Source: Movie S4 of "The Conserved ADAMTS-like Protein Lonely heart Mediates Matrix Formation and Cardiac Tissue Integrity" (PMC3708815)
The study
The authors study two Drosophila extracellular matrix genes, lonely heart (loh, an ADAMTS-like protein) and pericardin (prc, a collagen), and test what they do in the heart, including whether the heart of mutants can move hemolymph through the body.

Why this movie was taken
It is the wild-type control for a dye angiography test (the control strain in the paper is white1118). A pharate adult (shortly before eclosion) was glued to a slide with double-sided tape and the operculum was removed so that the head can be seen. The fluorescent tracer uranin (green) was injected once, laterally into the abdomen. Green brightness reports tracer, though some background light may also be present. Anterior is to the top; single view, filmed with a stereo microscope, UV lamp and consumer digital camera. The paper says recording lasted three minutes; no clock or scale bar is seen in the frames supplied, and it is unsure how the first frame relates to the injection. Many frames are duplicates.

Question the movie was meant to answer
After injection into the abdomen, does the tracer signal in the visible body regions, especially the head, change over time, and if so where and when?

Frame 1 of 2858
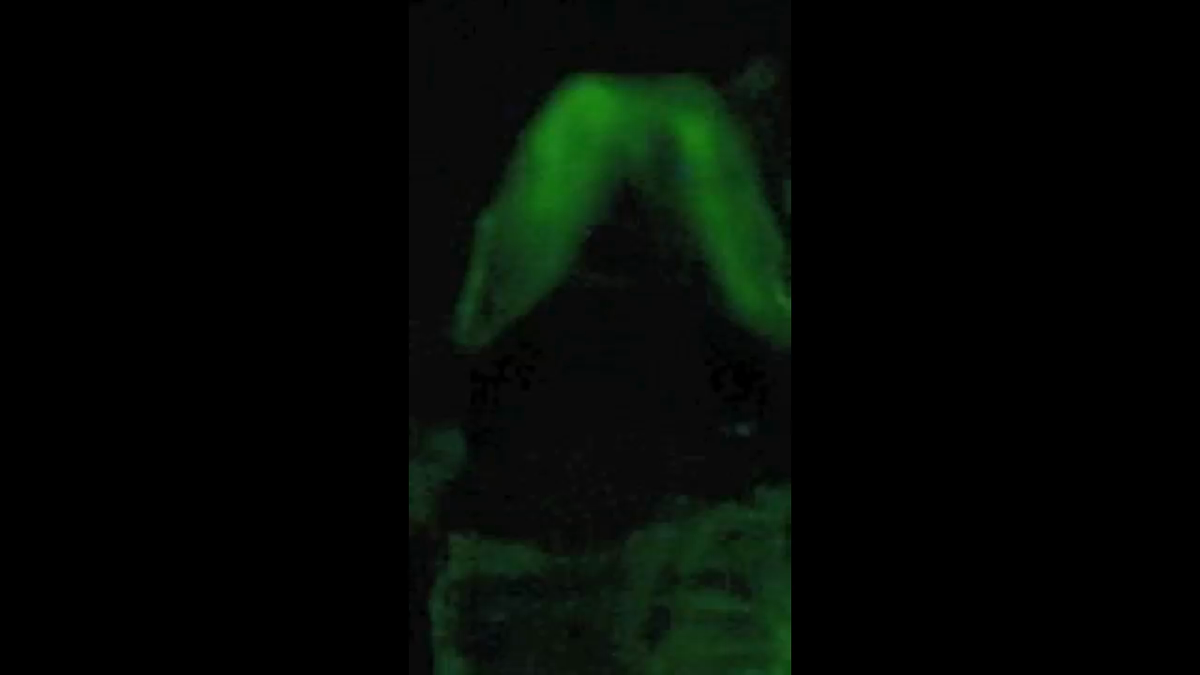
This is a pharate adult fly, nearly ready to eclose, whose circulation is open: hemolymph bathes the organs directly. The heart, a muscular tube along the dorsal midline of the abdomen, takes in hemolymph through valved ostia and drives it forward through the narrower aorta to the head; it then percolates back through the body cavity. In other work, the adult fly heart also reverses its beat periodically. A collagen-rich matrix containing Pericardin holds the tube to its supporting pericardial cells and muscles. This control animal should have that network intact, so it sets the benchmark for loh and prc mutants.

Uranin placed in the abdomen turns hemolymph transport into a visible signal. Diffusion over about a millimetre would probably take many minutes, so prompt arrival in the head would favour bulk flow, although injection pressure or body movements could also contribute.

The exposed head is probably the dark region in front of the dim, ridged case around the body, and it shows no clear tracer signal yet. The bright arch ahead of it may be opened pupal case or other fluorescent cuticle; its identity is uncertain, and brightness already present cannot be read as delivered tracer. One frame cannot show whether the heart is beating.

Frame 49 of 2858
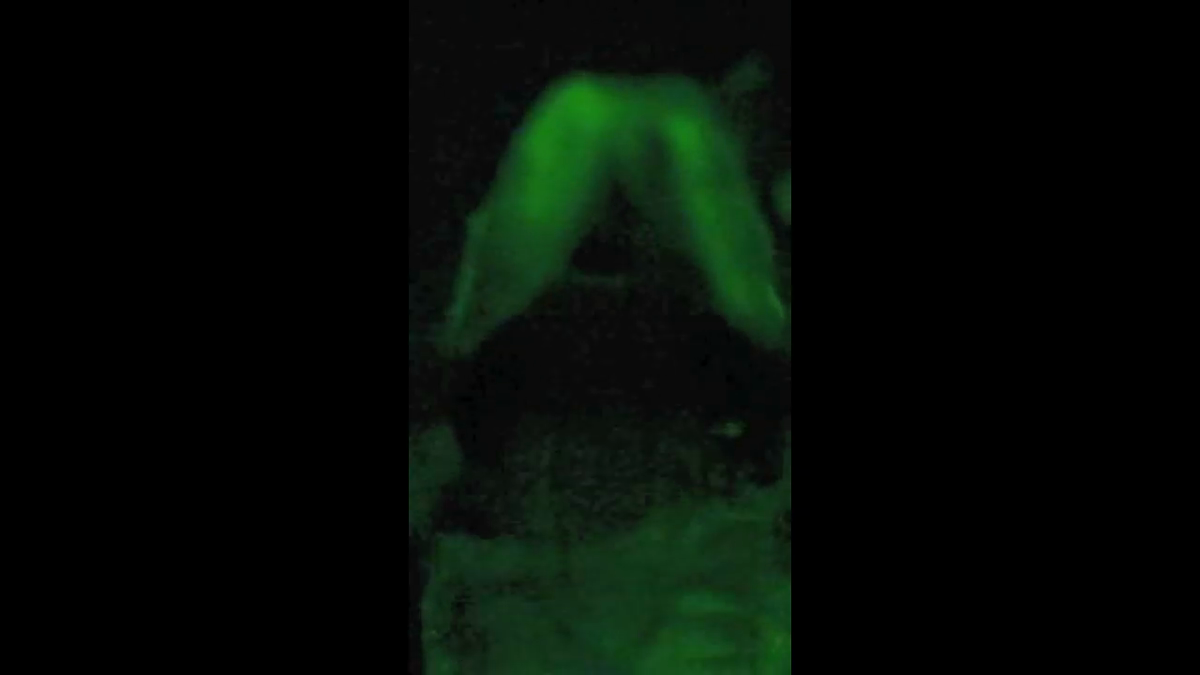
Tracer is probably now spreading forward through the hemolymph of the trunk, toward the head. The part of the body inside the ridged case stays dim until late in this interval, then lights up, so that its formerly dark patches fill in and its ridges are partly masked. A fainter haze extends onto the tissue just ahead of the case, which is probably the front of the thorax, while the head beyond it stays dark. The bright arch changes by only about 5% while the trunk gains far more, which argues against a general rise in exposure and supports reading the arch as background fluorescence rather than delivered tracer.

If the three minutes span the whole movie, the step came at about three seconds and took a fraction of a second, too fast for diffusion along the body. Bulk flow is more likely, but the fly shifts slightly just beforehand, so pressure from the injection or a body contraction could have pushed hemolymph as readily as the heart. The step is abrupt, so sustained brightening is needed to confirm it. No heartbeat is resolved.

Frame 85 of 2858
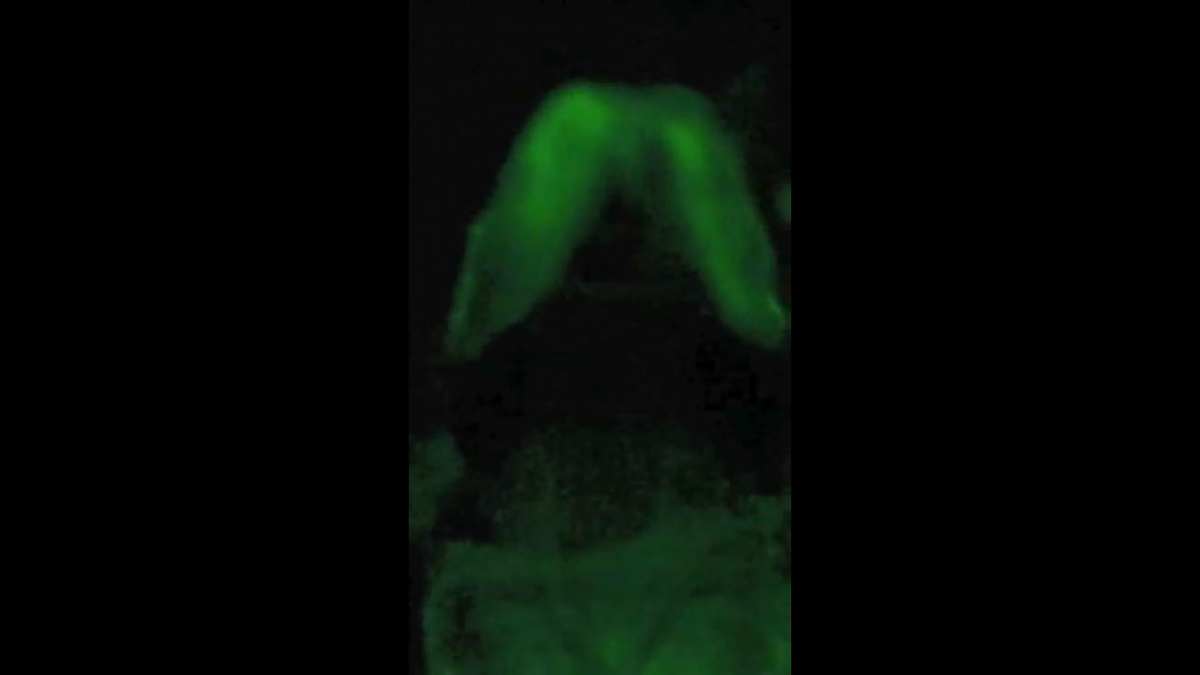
The trunk keeps much of its new tracer signal, but the head has not clearly received any. The signal in the thorax climbs for most of this interval, and a faint dome just ahead of the ridged case, probably the front of the thorax, becomes smoother and easier to see. Then, in under a second if three minutes span the movie, the dome loses about half its brightness and fades back to patchy haze. The head in front of it stays dark.

The loss comes together with a small shift of the whole view and a dimming of the arch by about 5%, so a change in position, focus or illumination probably explains part of it. It does not cancel the earlier gain: at the end, the rear of the visible trunk is still well over one and a half times as bright as before the first step, while the arch is no brighter. Some dye has therefore very probably moved into the trunk, although a brief backward movement of hemolymph, for example as the injection pressure was released, cannot be excluded.

The cause of that movement is open, because neither a beat nor the transport it drives is resolved here.

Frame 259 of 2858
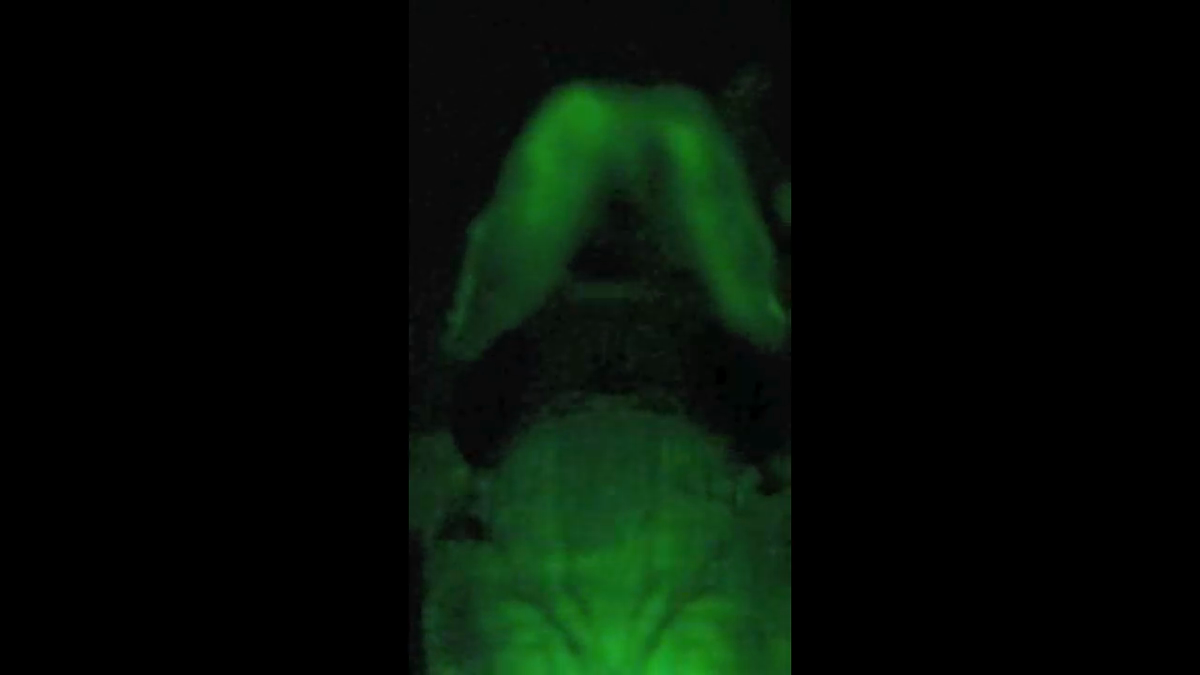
Tracer-laden hemolymph is now very probably moving forward through the trunk. The signal rises persistently, strongest near the midline at the rear of the visible body, where it nearly doubles and where unstained or shading bands stand out against it. The dome ahead then lights up as a continuous surface, its sides before its centre, and by the end brightness is encroaching on that darker centre from behind. The arch stays within about 2%, so exposure cannot explain this.

The rise is smooth and slows toward the end. If three minutes span the movie, it took about eleven seconds, fast enough to favour bulk flow over diffusion. The heart could drive it, but no tube or beat is resolved yet, and residual injection pressure or body contractions remain possible.

The dome lies behind and between two black lobes that are probably the compound eyes, so it is most likely the front of the thorax and the dark region ahead is the head. That region gains only a slight haze, so arrival in the head has not happened yet.

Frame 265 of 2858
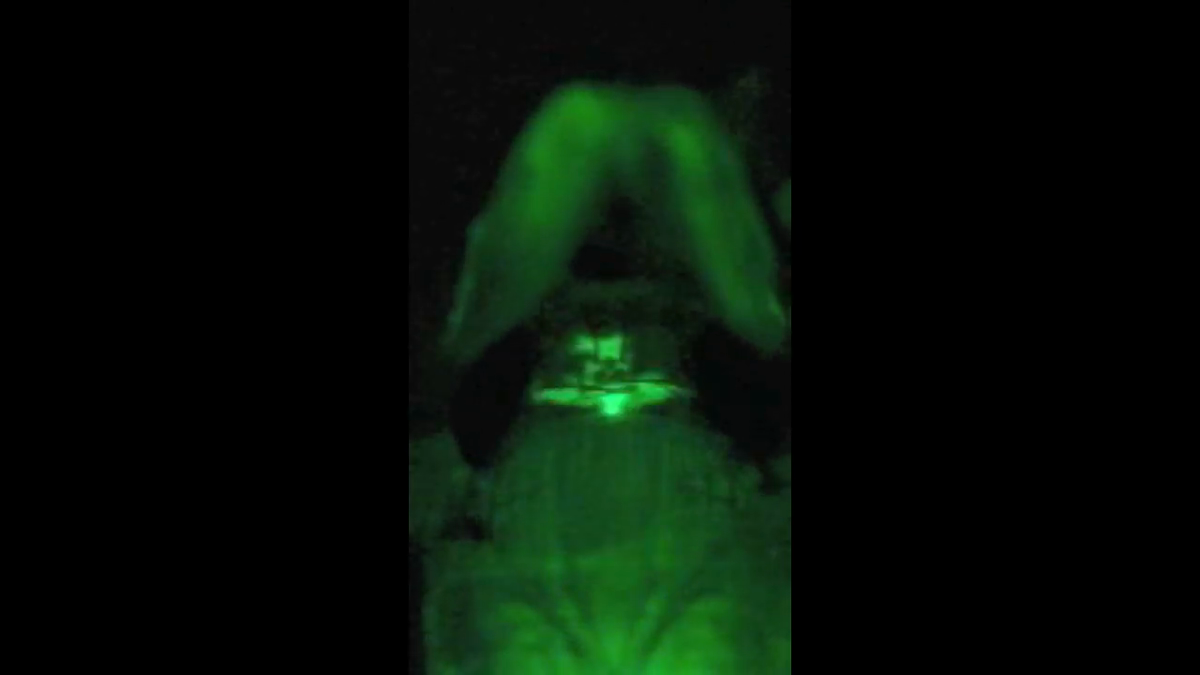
A bolus of tracer has now passed forward through the thorax and burst into the head. The thorax first flashes along and around its midline, from the rear to the middle; then the rear dims again, the front of the thorax brightens, and intense signal appears just ahead of it. There it forms a transverse band with a bright midline spot at the neck and patches further forward, between the two black compound eyes. The dome behind the neck is therefore the front of the thorax.

This back-to-front order, within about a third of a second if three minutes span the movie, is the first visible forward-moving pulse. The arch stays constant, so exposure cannot explain it, and diffusion would be far too slow. It fits known anatomy: the aorta carries hemolymph through the thorax and releases it at the front. Light scattered through flight muscle would explain why the passing bolus looks like a broad glow rather than a tube.

A heart-driven pulse is likely, but one pulse could also be a pressure surge, so repetition and persistence matter. The lasting gain at the front of the thorax may partly be glow from the bright head beside it.

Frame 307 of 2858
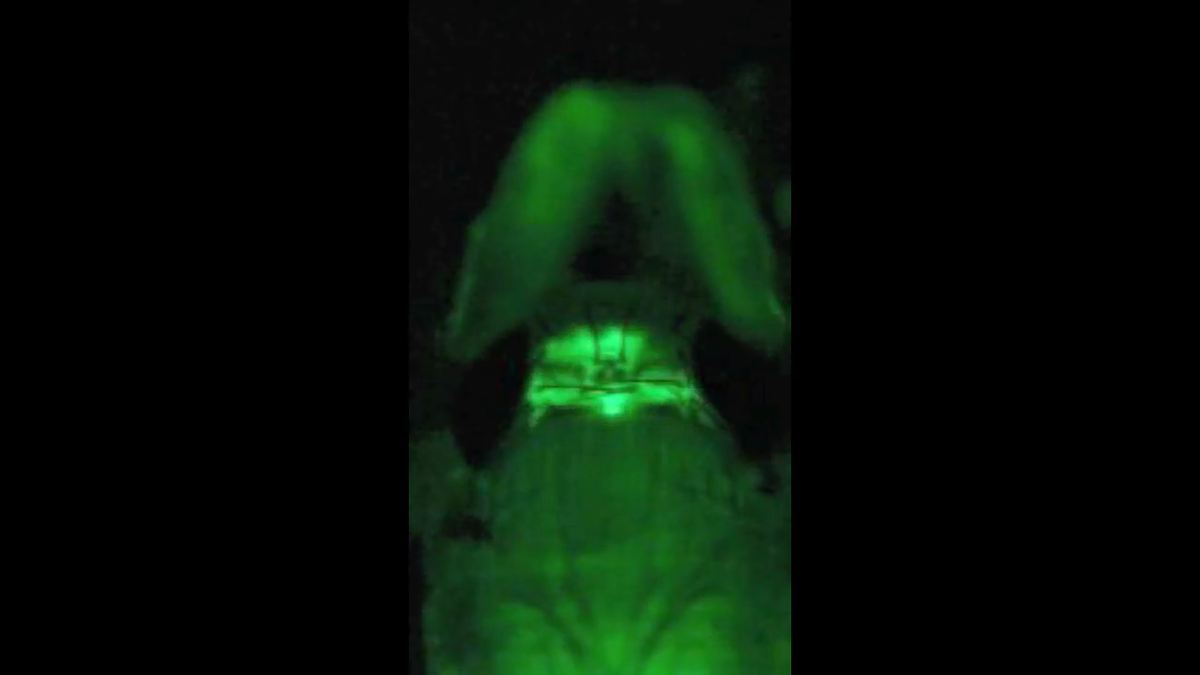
A second bolus of tracer reaches the head, so delivery is now pulsatile rather than a single surge. The forward patches first widen slowly to one side of the midline. Then the thorax flashes near its midline for a fraction of a second, about 1.9 seconds after the first flash if three minutes span the movie. With that flash and just after it, the head fills further in one quick step: the band at the back of the head spreads to the inner eye margins and thin streaks appear behind both eyes. The flash fades at once, but the head keeps its gain, as expected if the aorta carries dye through the thorax and releases it into the spaces between brain and head capsule.

The black eye lobes stay dark, perhaps because their screening pigment hides any dye beneath, and the front of the head remains dim. The arch is steady, so exposure does not explain the step, and its link to the thoracic flash makes external leakage through the neck unlikely. A heartbeat, or a short run of beats, is the likeliest pump; unseen abdominal contractions remain possible. Dark lines between the patches are probably bristles or cuticle.

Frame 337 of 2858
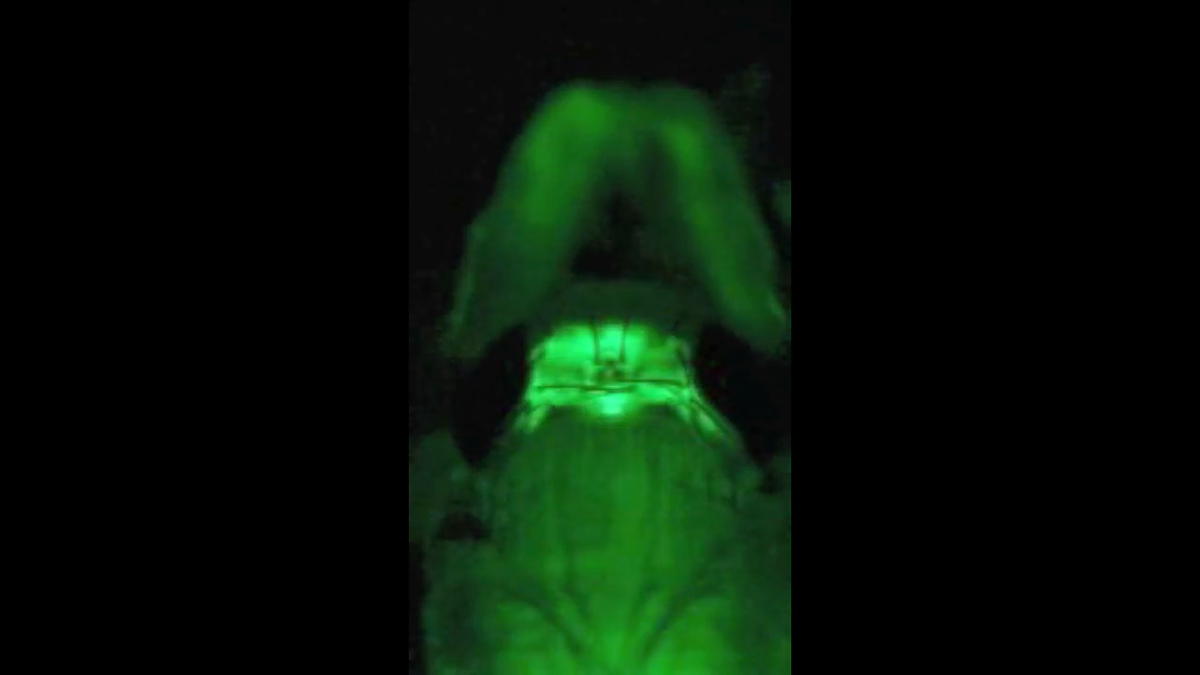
The head is being filled beat-like, by separate pulses of tracer-laden hemolymph. Early in the interval the thorax flashes near its midline, and the head gains at once: signal strengthens along the rear of the head and extends about halfway down the narrow rim behind one eye and less far behind the other. The head then holds almost still until a second thoracic flash begins at the end of the interval. The lengthwise stripe that comes and goes in the thorax is therefore probably the glow of dye passing along the aorta, spread by the muscle above it.

If three minutes span the movie, these flashes follow the previous one by about 1.3 and then 1.6 seconds, a fairly regular rhythm. Repeated pulses with stillness between them fit a working heart better than a steady push left over from injection.

The dorsal patches between the eyes fill unevenly: one side is bright early, while the other lags and is only partly filled. Uneven sinuses around the brain, air sacs and muscles probably route the flow this way. The spot at the neck stays among the brightest points, as expected where dye enters. The front of the head remains dim, with a fairly sharp boundary.

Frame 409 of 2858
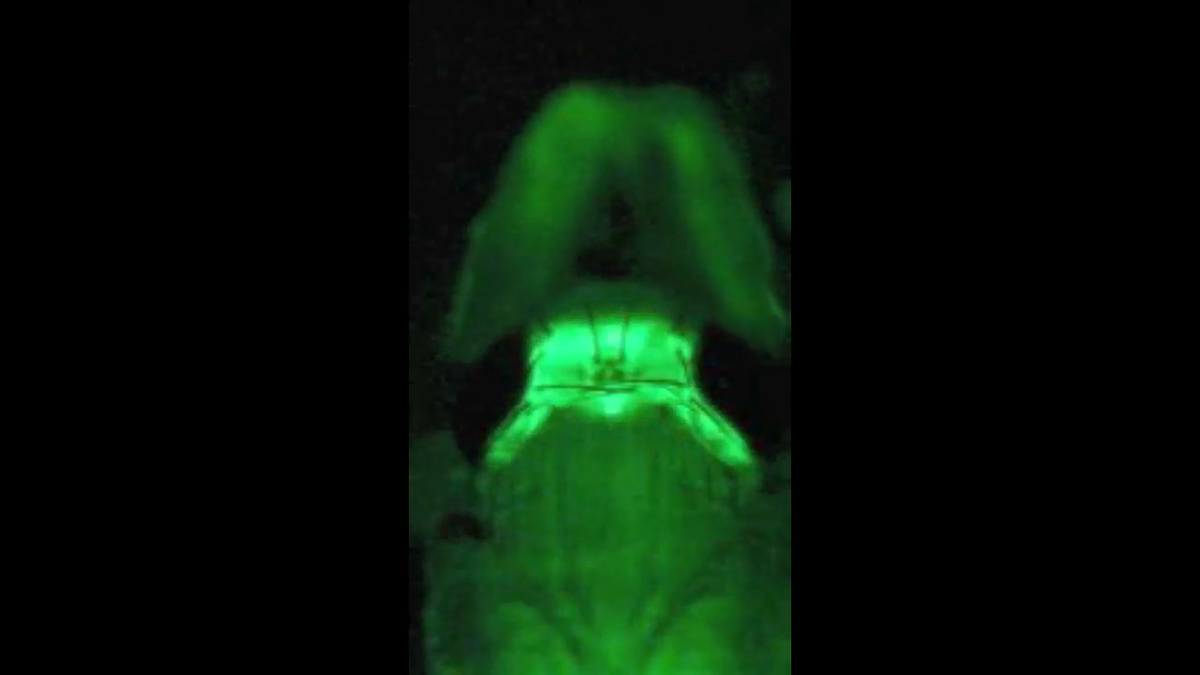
Tracer-laden hemolymph is now running outward from the midline along the back of the head, filling the narrow spaces behind both eyes almost to their outer ends. It advances in steps: the thorax flashes several times near its midline, and each clear flash is accompanied or followed within about a third of a second by a further gain in the head, on the three-minute timescale. One rim fills ahead of the other, and both are bright along most of their length by about two-thirds of the interval. The lagging dorsal patch between the eyes also brightens, though a duller area remains in it. The rim that led lies on the same side as this late patch, so a tilted head alone does not explain the asymmetry. Separate sinuses filling at different rates, shaped by brain, air sacs and muscle, fit better.

The flashes then cease for about two seconds and the head stops gaining, which ties filling directly to the pulses rather than to slow seepage. The front of the head stays dim behind the same sharp edge.

The arch is steady, so exposure cannot explain the head's gain. Between flashes the thorax is slightly brighter than before, so some dye may be staying there. The heart is probably pumping these pulses forward through the aorta.

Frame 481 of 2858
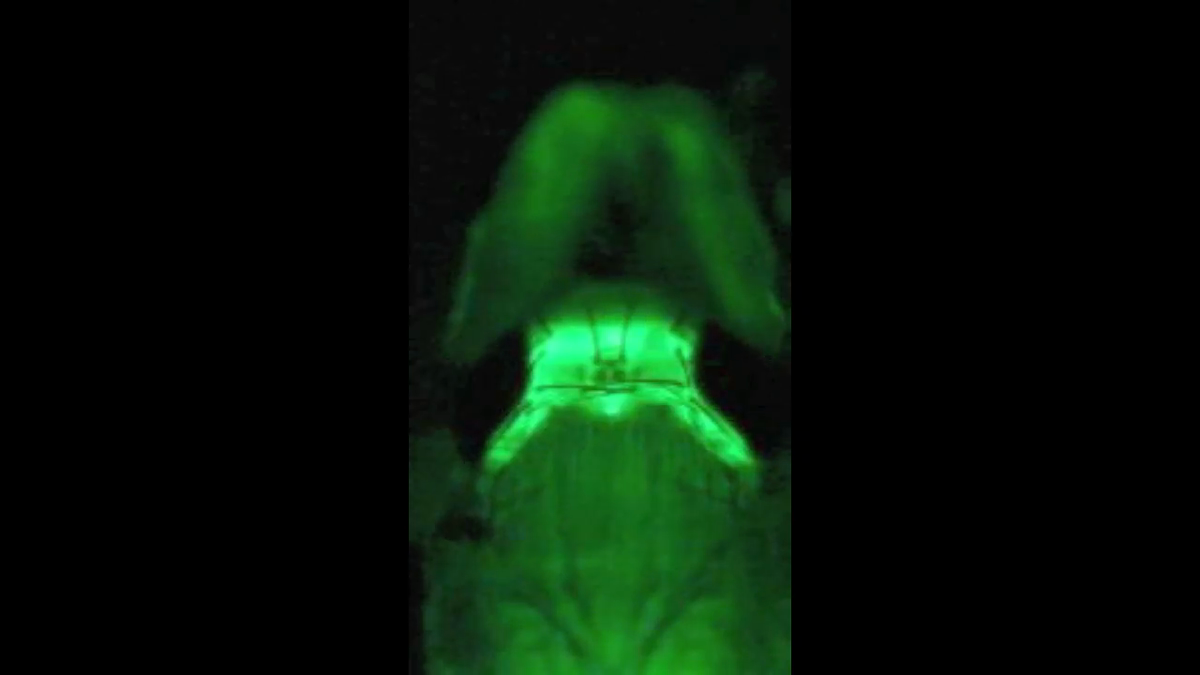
The head takes in two more pulses of tracer and then pauses. The thorax flashes near its midline at the start of the interval and again about 1.3 seconds later, if three minutes span the movie, and each time the head gains a step. The rims behind the eyes gain most: the lagging rim brightens by about a third and the leading one by about an eighth, so they become more alike. The lagging dorsal patch between the eyes also brightens a little, so the two sides nearly match, which supports a filling delay over fixed differences in cuticle. The front of the head, still much dimmer, gains about a quarter.

For the last three seconds or so there is no flash and almost no change in the head. Incoming hemolymph is therefore probably still supplied in bouts, with the pump idle, weak or running backward between them. The brightest dorsal area is at the camera's limit and can show no further gain, but the rims and front are not.

Small dark spots at the midline now stand out against the dye and are probably the pigmented ocelli, with bristles around them. This supports reading the bright area as the top of the head seen through its cuticle.

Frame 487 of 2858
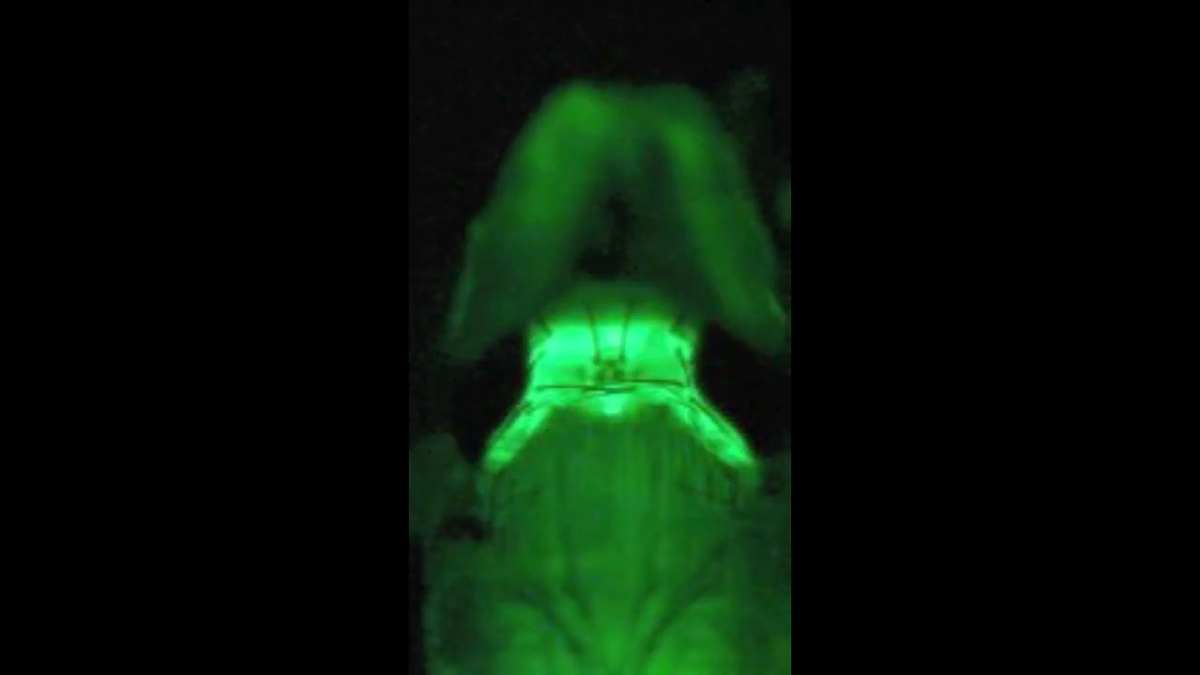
Another pulse of tracer is passing forward to the head. The thorax flashes, brightening by about a tenth near its midline and fading outward, and in the same short interval the rims behind the eyes, the dim front of the head and the unsaturated part of the dorsal head all gain slightly. The arch hardly changes, so this is not a shift in exposure, and the glow is confined to the thorax and head.

This ends the pause of the previous few seconds and matches the earlier pulses, though it is weaker against the now brighter thorax. As before, no narrow tube is visible; flight muscle and cuticle above the aorta probably blur the passing dye into a broad patch. The lengthwise stripes that show more clearly on the thorax may be that muscle, or rows of bristles, standing out against the lit hemolymph beneath.

If three minutes span the movie, this took about 0.4 seconds, time enough for a heartbeat or two. The flash is probably their product, so it supports continued intermittent pumping, although the heart itself is out of view.

